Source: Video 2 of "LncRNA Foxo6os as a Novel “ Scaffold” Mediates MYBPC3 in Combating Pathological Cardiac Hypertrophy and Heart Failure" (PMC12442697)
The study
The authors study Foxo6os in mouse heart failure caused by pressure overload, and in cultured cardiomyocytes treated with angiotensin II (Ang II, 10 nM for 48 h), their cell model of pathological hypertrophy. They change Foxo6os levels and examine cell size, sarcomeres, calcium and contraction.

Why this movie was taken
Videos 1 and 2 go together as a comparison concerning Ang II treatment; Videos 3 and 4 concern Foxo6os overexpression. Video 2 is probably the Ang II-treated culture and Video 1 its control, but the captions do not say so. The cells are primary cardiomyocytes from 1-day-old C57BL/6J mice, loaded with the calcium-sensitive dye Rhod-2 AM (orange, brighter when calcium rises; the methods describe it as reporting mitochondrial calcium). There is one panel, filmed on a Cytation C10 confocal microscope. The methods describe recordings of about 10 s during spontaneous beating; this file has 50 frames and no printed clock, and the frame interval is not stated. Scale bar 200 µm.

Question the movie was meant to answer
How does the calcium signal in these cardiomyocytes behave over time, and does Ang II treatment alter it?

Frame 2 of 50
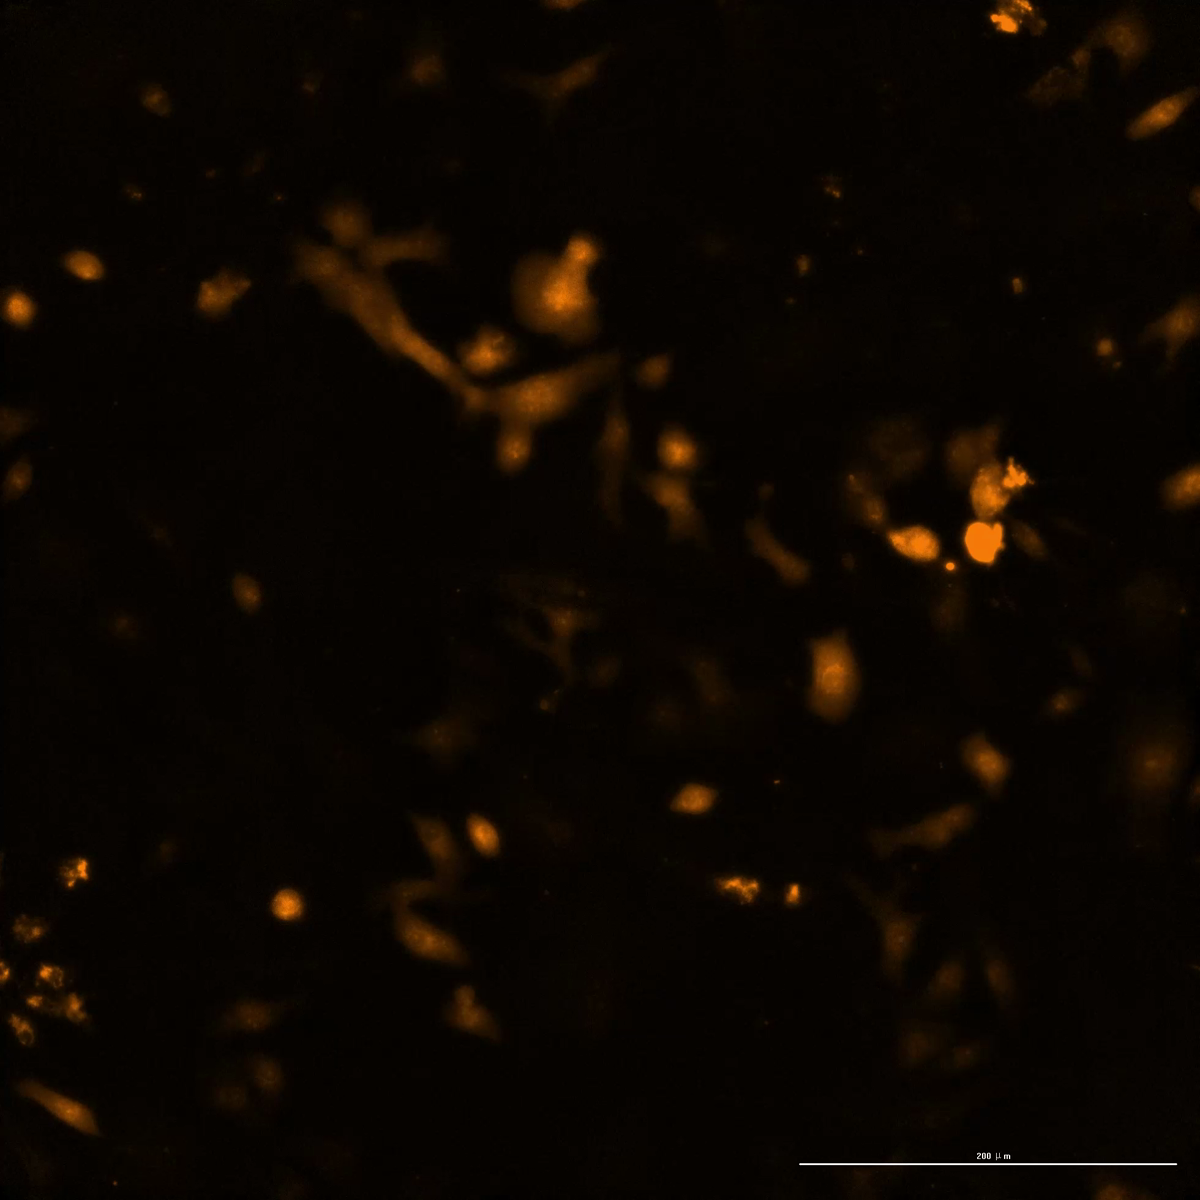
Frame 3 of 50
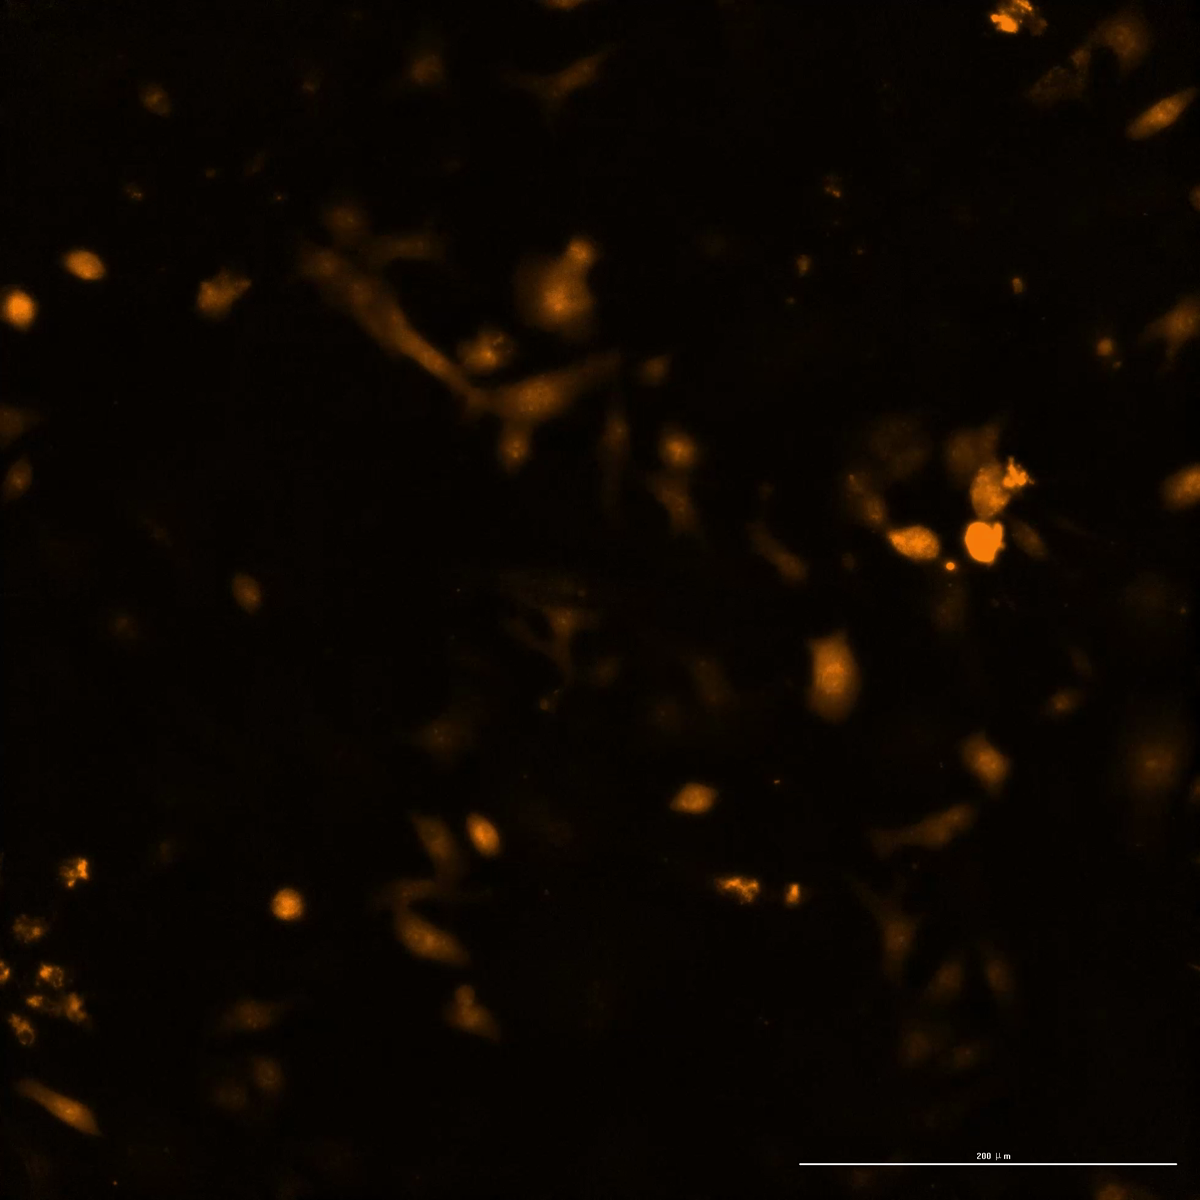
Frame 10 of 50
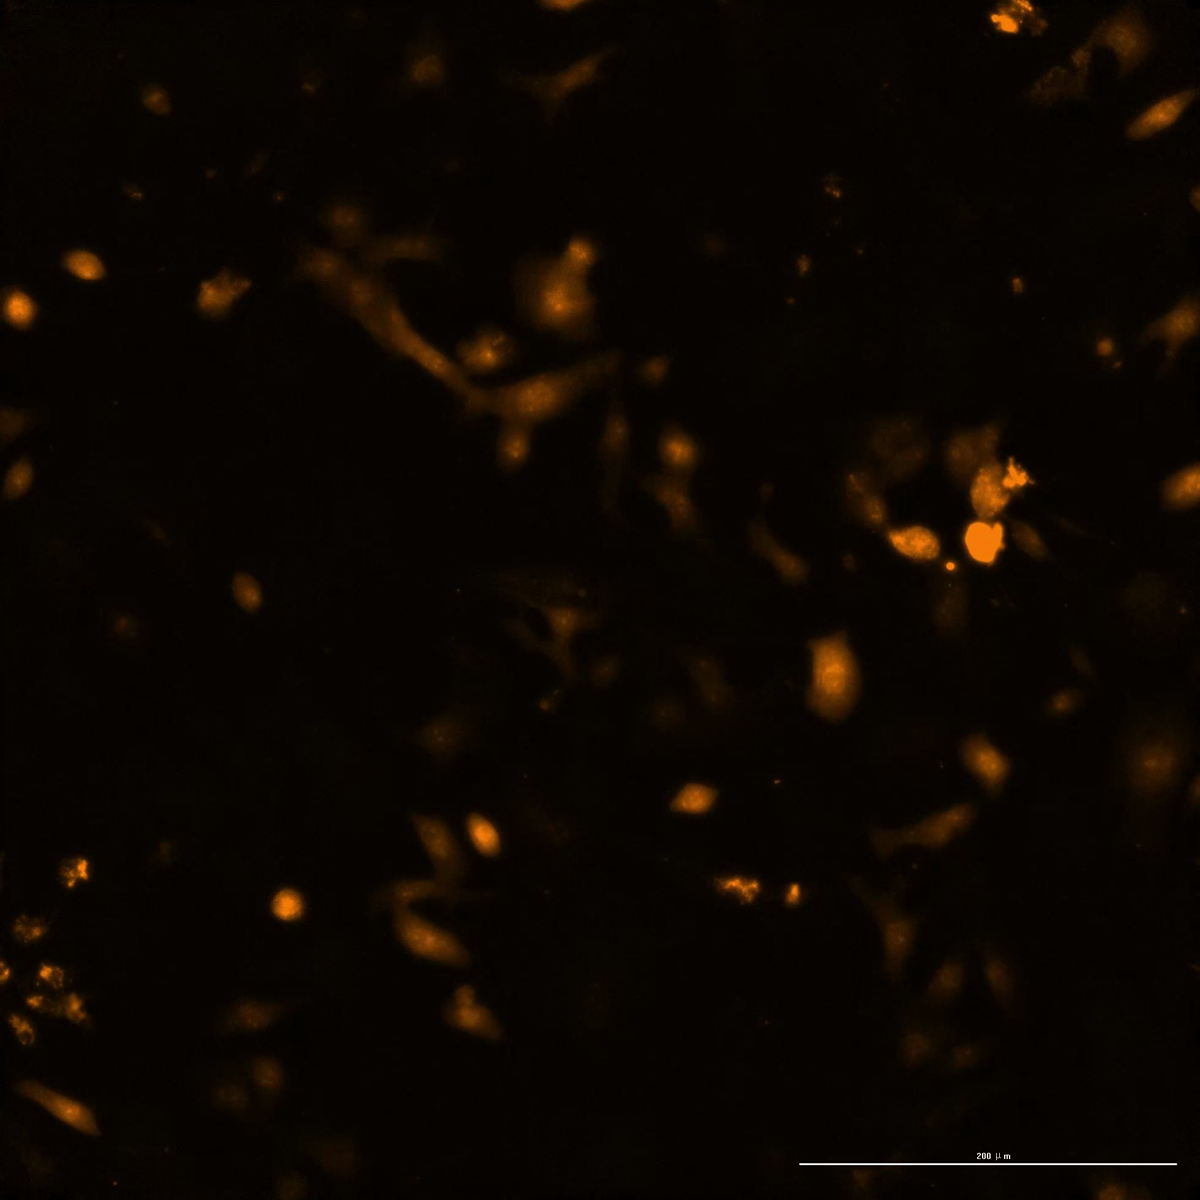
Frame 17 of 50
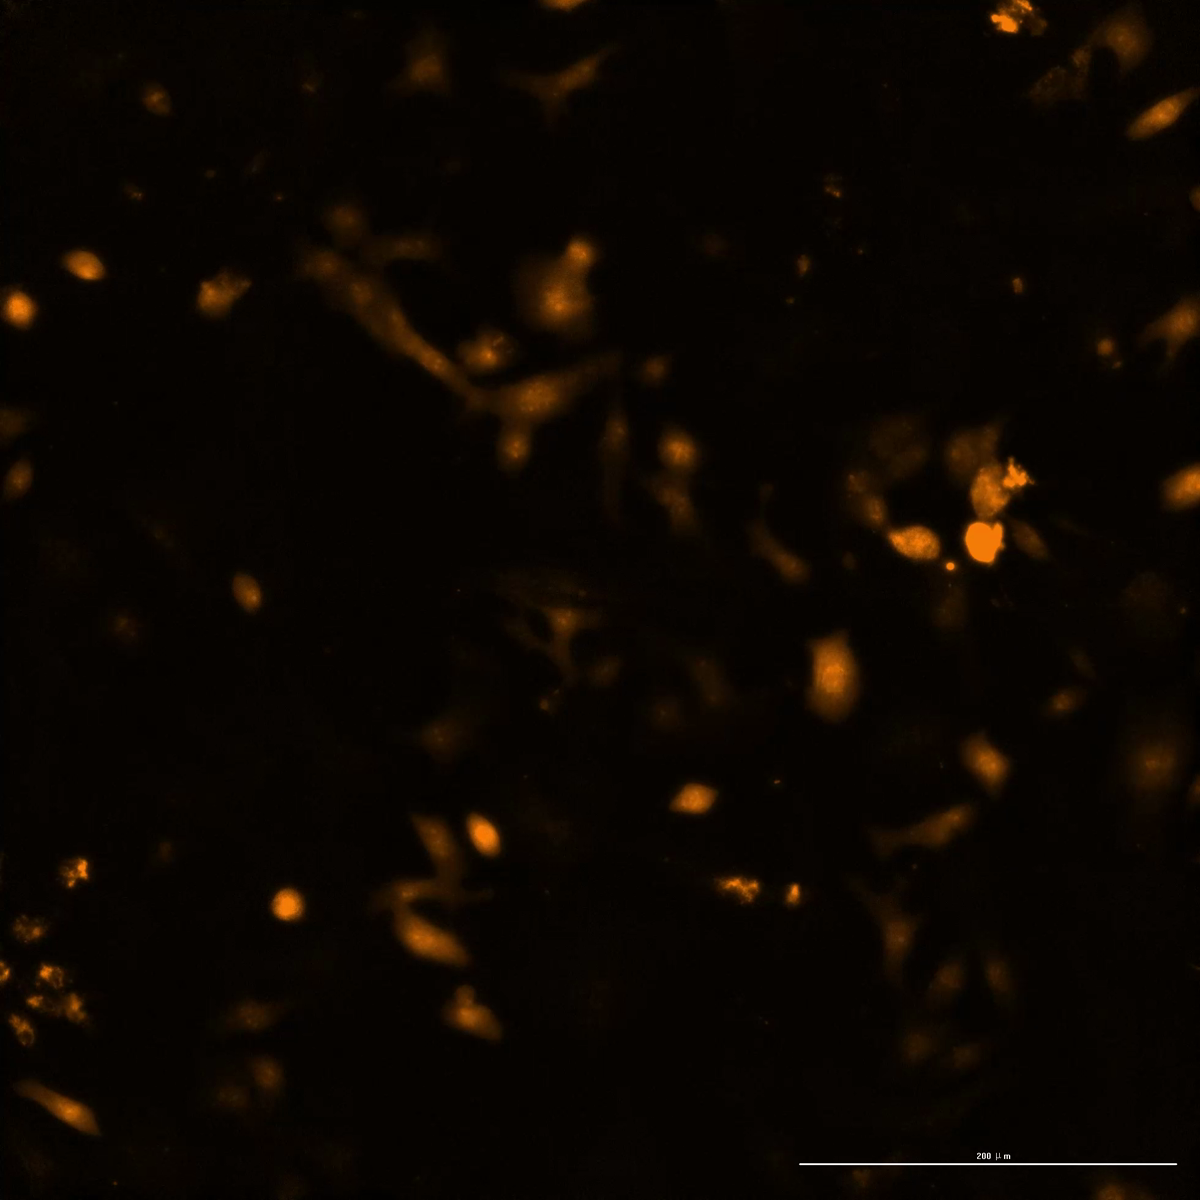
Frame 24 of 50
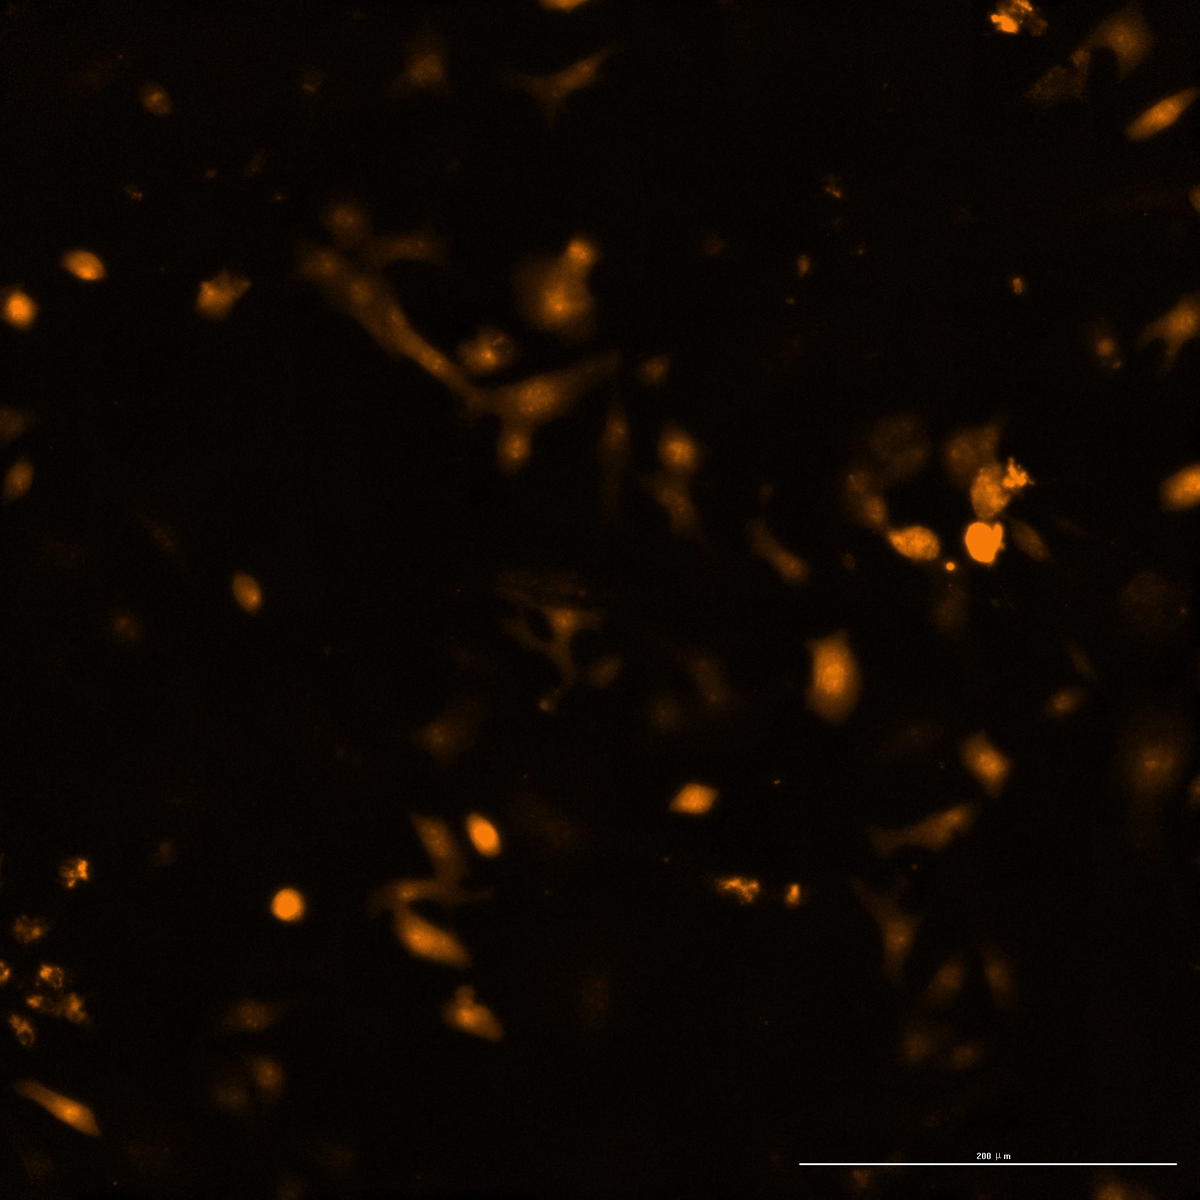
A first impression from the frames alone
Most of the transient is lost before the resting signal rises, on an intact rhythm. Frames (earlier measurements): the network rise is about 63% of the first at frame 9 with a flat resting level, and about 24% at frame 16, when the resting level has only begun to creep up. The floor reaches about a quarter of the first transient by frame 24 and about half by frame 45, after the collapse. Knowledge: slower clearance alone would raise the floor without shrinking the increment per beat. Inference: the step that fails first is calcium entry, store release or the dye's response, with calcium loading as a later, perhaps separate, phase. Because this file has its largest beats at the very start of imaging, and the other videos also fade, a treatment comparison would depend on which beats were averaged. The order of the two phases could be a signature of light acting on dye-loaded myocytes.

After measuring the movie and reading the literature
Heartbeat calcium signal fades quickly during filming
In one group of connected mouse heart cells, the calcium flash at each beat shrank to about a quarter within 14 movie frames while the rhythm went on and the resting signal climbed slowly from the start; fading of the beats was seen in all four of the paper's videos, and imaging light is the likely but untested cause.

Tests that would decide the cause, such as a dark or light-dose control, caffeine, and a second indicator, are absent from these files. What follows about light and mechanism is inference.

Beating heart cells raise and clear calcium at every beat. Here a branching chain of cells and its neighbours flash together, and the flashes die away within about 25 frames. The first reader proposed that the flash is lost before the resting signal rises, so that calcium entry or release fails first.

The fading is real. Alternate beats give 100, 60, 25 and 11% of the first flash at frames 2, 9, 16 and 23, in 6 of 6 sub-regions. Only 3.5 frames cover a beat, so I simulated unchanging beats sampled this sparsely: they never lose as much beat-scale variation as seen. The exact fractions remain sampling-dependent. The rhythm keeps its 3.5-3.6 frame period while it can be measured.

The order is not as stated. The resting level climbs from the first interval, by 8, 17.5 and 30% of the first flash at frames 8, 15 and 22. Flash and floor change together; in this network the flash changes faster. That is not general: among objects that lost half their flash, only 13 of 40 across four movies had a small floor rise, 6 of 10 here.

Slower removal alone is unlikely. It fits far worse than a falling increment with fixed decay (rms 3.35 against 0.84), and the signal one frame after the peak becomes a smaller share. One result goes against a simple loss of release: allowing removal to speed up, with a constant increment, gave an intermediate fit (1.65) at the edge of the permitted range. A narrower flash, or changed response or location of the dye, thus stays open.

The fade is not specific to a treatment. It occurs in 57 of 63 repeating objects across the four videos, and Fig. 8A,B shows it in every group, control included. The authors say cells could not maintain viability under the laser. Fig. 8 appears to plot frame differences: the empty-vector Ang II trace matches this movie at r = 0.87 by my by-eye reading, so the assumed label of Video 2 may be wrong. Differencing hides the resting rise. Group comparison would be safest on first beats.

Light damage through rhodamine dyes is known; neonatal myocytes with such a reporter stop firing at 561 nm. What is left as new is narrow: in one network, the calcium flash fails faster than the floor rises while the rhythm persists.

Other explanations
1) Slower clearance alone: poor fit (rms 3.35 v 0.84), residue one frame after the sampled peak shrinks rather than grows (0.27, 0.22, 0.10, 0.12). About 4%. 2) Faster or narrower transients, for example quicker removal: NOT excluded. With constant increment and a linear floor the fit chose clearance that speeds up, at its allowed limit, rms 1.65, and the residue falls too; at 3.5 frames per beat width and height are poorly separated. About 15%. 3) Dye: ceiling is disfavoured (no clipping, absolute peak falls 65.6->50.3), but altered response or cytosol-mitochondria redistribution of Rhod-2 is untested. About 20%. 4) Aliasing: excluded as whole cause, but it limits exact fractions. About 2%. 5) Run-down from incubation in PBS, unrelated to light: fades from the file start in 4/4 movies, but no dark control. About 12%. 6) Drift or bleaching: shift <=0.4 px, floor rises, dark ring steady. About 2%. 7) Ang II: fade occurs in every movie and all four plotted groups. About 2%. Rivals 1-3 concern the mechanism and 4-7 the cause, so the figures do not form one sum.

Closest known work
Nearest, opened: PMC11503488, neonatal rat cardiomyocytes with a rhodamine voltage reporter stop beating and firing after 156 s at 561 nm, relieved by a triplet quencher. Same: neonatal myocytes, rhodamine-type dye, light-driven functional loss. Differs: voltage, firing stops. Left as new: calcium flash fading faster than the floor rises while rhythm remains, in one network. Also opened: PMC9332902, calcium dyes described as phototoxic, Rhod-3 compared over days; PMC7456775, phototoxicity limits optical mapping; PMC6028913, drawbacks of dyes, Rhod-2 only partly mitochondrial; PMC8818789, Rhod-2 cytosolic and mitochondrial transients. None showed beat-by-beat fade against floor in the passages read. Searches covered titles and abstracts only, ten in all.

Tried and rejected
Kept out: call-17 fade counts, because ROIs were chosen on early activity, which favours finding a fade; replaced by brightness-chosen objects. A 7-frame integral as an alias-free measure gave 1, 0.48, 0.23, 0.10 but failed its own simulation (constant-amplitude beats gave ratios from negative to 0.87), so it is not used; the SD test in a check replaces it. The residue test is weakened by possible phase drift. Floor counts are approximate: threshold is 0.33 of a second-difference amplitude, and step-like rises or falls in Videos 3 and 4 enter them (5 of 15 had a falling floor). Clipping, drift, background: no support. A compression change near frames 18-22 raises pixel noise in all files but moves dark background only about 0.5 unit. ROI (984,1163) in a check is the scale bar.

